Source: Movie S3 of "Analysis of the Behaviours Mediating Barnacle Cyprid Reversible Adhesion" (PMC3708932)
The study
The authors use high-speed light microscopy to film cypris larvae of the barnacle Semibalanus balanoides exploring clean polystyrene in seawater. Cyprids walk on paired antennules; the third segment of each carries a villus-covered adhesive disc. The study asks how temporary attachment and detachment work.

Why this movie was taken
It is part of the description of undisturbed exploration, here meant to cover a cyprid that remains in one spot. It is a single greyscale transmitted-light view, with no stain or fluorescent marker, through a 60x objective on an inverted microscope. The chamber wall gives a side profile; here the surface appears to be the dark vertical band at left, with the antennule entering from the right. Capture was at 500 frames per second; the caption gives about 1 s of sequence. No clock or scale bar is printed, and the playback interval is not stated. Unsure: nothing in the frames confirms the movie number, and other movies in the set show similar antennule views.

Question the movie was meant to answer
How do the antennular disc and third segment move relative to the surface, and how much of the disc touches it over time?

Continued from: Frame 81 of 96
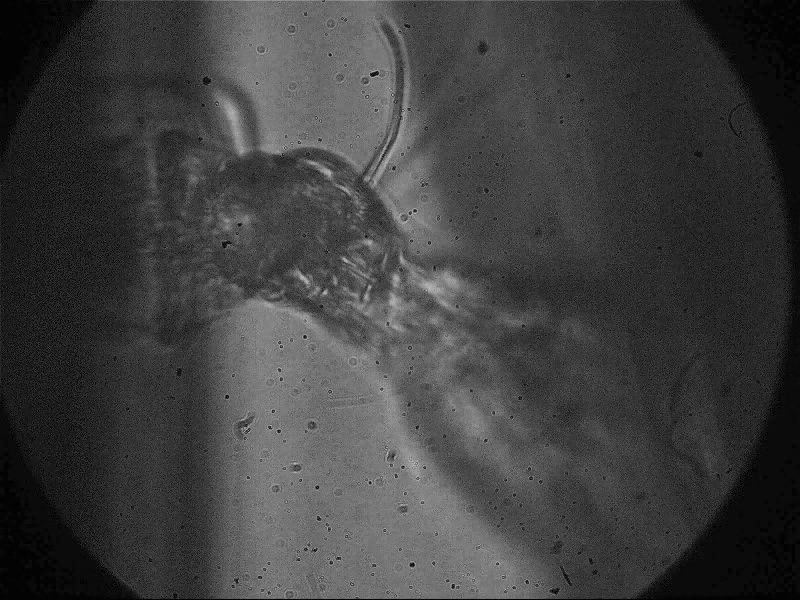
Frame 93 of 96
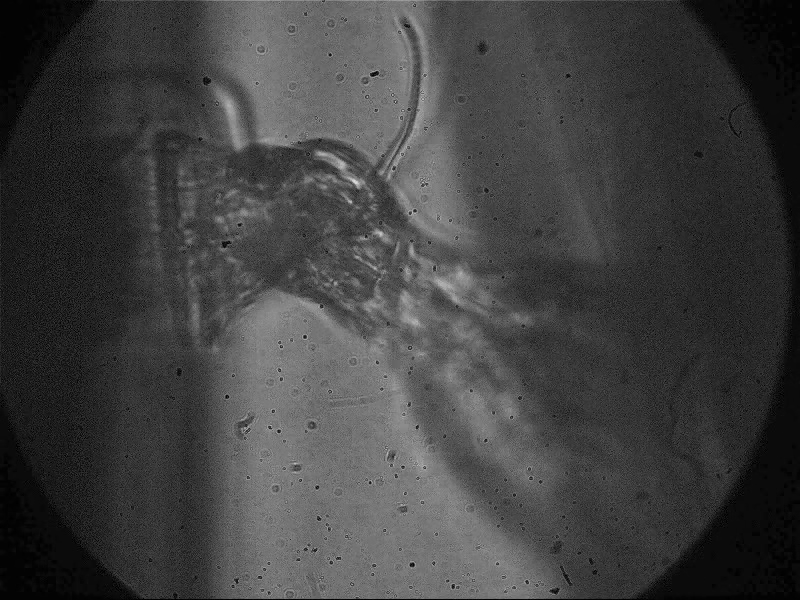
The cyprid is peeling its disc from the other side, lifting the margin opposite the setae while the setal-side margin stays at the wall as the pivot. This mirrors the first tilt, though the face ends only about seven degrees past parallel, much less steep than that tilt. The body shadow first creeps a little further toward the surface and halts, yet the face already turns past parallel in this phase. The shadow then withdraws from behind the rear seta, and the lifting margin draws out of the dark band, fastest at the end, leaving its hair-like fringe sharper. The possible small lift in my last note was therefore probably the beginning of this one.

The third segment appears to be stretched as it is levered: its wall narrows into a deeper waist opposite the setae, and the rear seta's base moves away from the wall while the front one hardly shifts. Because the lift began before the body visibly retreated, movement within the antennule probably started the peel, and the withdrawal may then have sped it up by pulling through the limb; neither force is measured. Contact has probably shrunk toward the setal side, but the interface is hidden and complete release is not shown; this could still be another rock on the spot.

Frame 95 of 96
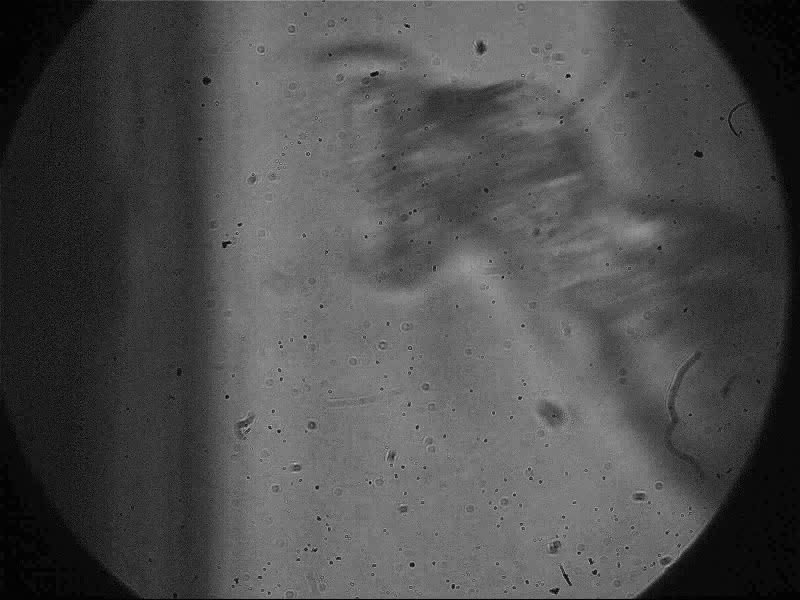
The cyprid has let go: the peel has ended in complete detachment, and the antennule is being pulled away from the surface. In the first frame of this interval the lift speeds up sharply, the opposite margin leaves the dark band, and the setal-side margin that had served as the pivot also begins to draw away. In the next, the whole disc comes free and travels most of its own diameter, leaving clear water between it and the wall, with the limb and body shadow withdrawing together. The texture of the limb is streaked by motion. The front seta still arches toward the wall, much as it did during attachment, so drag need not be what bends it.

Progressive peeling followed by sudden release fits contact shrinking to a small area that then failed under tension. Recoil of the stretched third segment probably added to the speed, with antennular muscle or body movement supplying the pull. No adhesive strand or residue is resolved.

My suggestion that this might be another rock on the spot was wrong; the last tilt was the release.

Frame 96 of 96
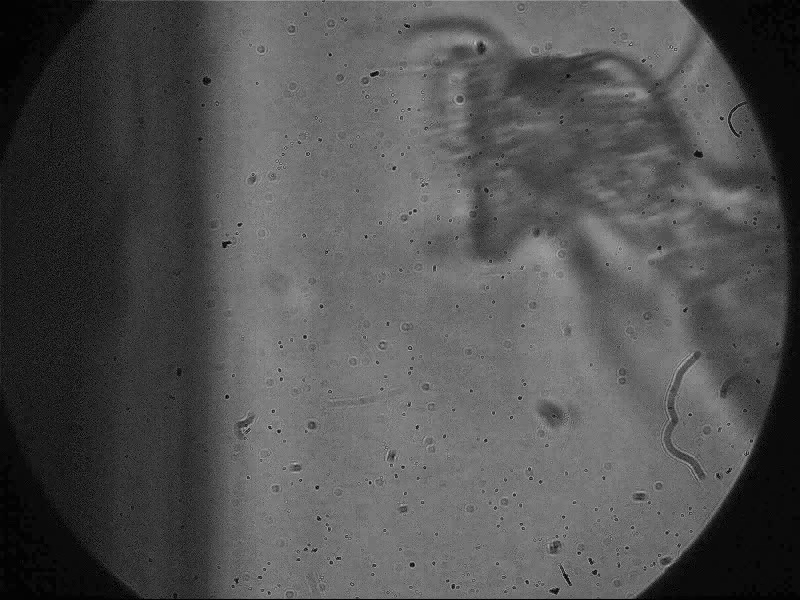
The cyprid keeps withdrawing its freed antennule, carrying the disc well clear of the surface and somewhat toward the setal side, while the body shadow retreats further. The limb is less smeared than a moment ago, so it is probably slowing after the abrupt release, as water drag would damp any elastic recoil within milliseconds; continued travel suggests muscle or body movement is still pulling.

The unloaded disc now faces the wall almost squarely, having lost the slant of the final peel. The flexible third segment has probably sprung back once the pivot let go. Fine projections fringe the face, perhaps villi, although motion streaks could look similar. The front seta still arches toward the wall, consistent with drag, though natural curvature may contribute.

No strand bridges the gap and no residue shows at the old contact site. From other work, cyprids can leave footprints of temporary adhesive, too thin to expect here, so clean separation is not demonstrated.

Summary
A cyprid stands on antennules whose adhesive disc must hold yet release on demand. Here a jointed, flexible limb moves above one anchored disc, rocking it twice before it peels away. Times are approximate: if the 96 frames span the captioned 1 s, each lasts about 10 ms.

The disc starts broadly applied to the wall (frame 1). Its setal-side margin lifts by about 14° (frames 1–15), and the disc rights itself by frame 24 (~0.25 s). It then tilts the same way again by about 5°, to frame 42, and rights quickly, mostly in frames 46–51. The second segment swings away from the setal side and back during this second rock. The probable body shadow approaches, pauses and withdraws (frames 13–45), then approaches again from about frame 54 to 85 while the disc stays nearly parallel to the wall and the limb's joints and soft third segment take up most of the movement. The opposite margin begins to lift at about frame 80, before the body visibly retreats (from about frame 87). The peel accelerates to frame 94, and the disc is free by frame 95 (~0.99 s).

Muscle, body movement and elastic cuticle probably all contribute; the movie cannot separate them.

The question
Partly. The movie clearly shows how the segment and disc move. The disc keeps its position while its face tilts and rights twice about the margin opposite the setae (frames 1–24 and 24–58), lies nearly parallel around frames 60–81, then pivots on the setal-side margin until release (frames 93–95). The third segment bends, rolls and deforms between this anchor and the swinging limb. A clear gap shows in frames 95–96, so the disc stayed on one spot for most of the sequence, not all of it.

Contact area is not measurable, because the dark wall band hides the interface. Contact probably fell during the tilts and recovered between them, but a parallel face does not prove full contact. Only its loss at the end is certain.

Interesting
The disc recovered from the steepest slant (about 19° with the setal-side margin raised) but released from one of only about 7° with the opposite margin raised. Slant alone therefore does not decide release; the pull as the body withdrew, or the state of contact, may matter more. A fixed preference for one side looks unlikely: in another movie from the same study (Movie S2), a detaching disc peels far up from what appears to be the setal side before letting go. Many detachments could be scored by peeling side and pull, with interference reflection imaging of contact from beneath.

The disc is only partly shielded from the limb. Its second tilt followed the sideways swing of the second segment (frames 24–50), though the disc margin moved about half as far as the segment. During the later body approach (frames 60–80) the limb folded while the disc turned by only a few degrees. The joint and soft third segment may pass on sideways levering more readily than body approach. I am fairly sure of the movements, less sure of the purpose. Tracking segment angles while displacing the body by known amounts would test it.

The front seta reaches into the dark band at the wall during attachment (frames 1, 50, 69) and remains arched after release (frame 96). It may touch the surface and report disc position or surface chemistry; natural curvature could explain the shape. Confidence is low. Focusing on its tip, ultrastructure for sensory dendrites, and ablation followed by scoring of exploration would help.

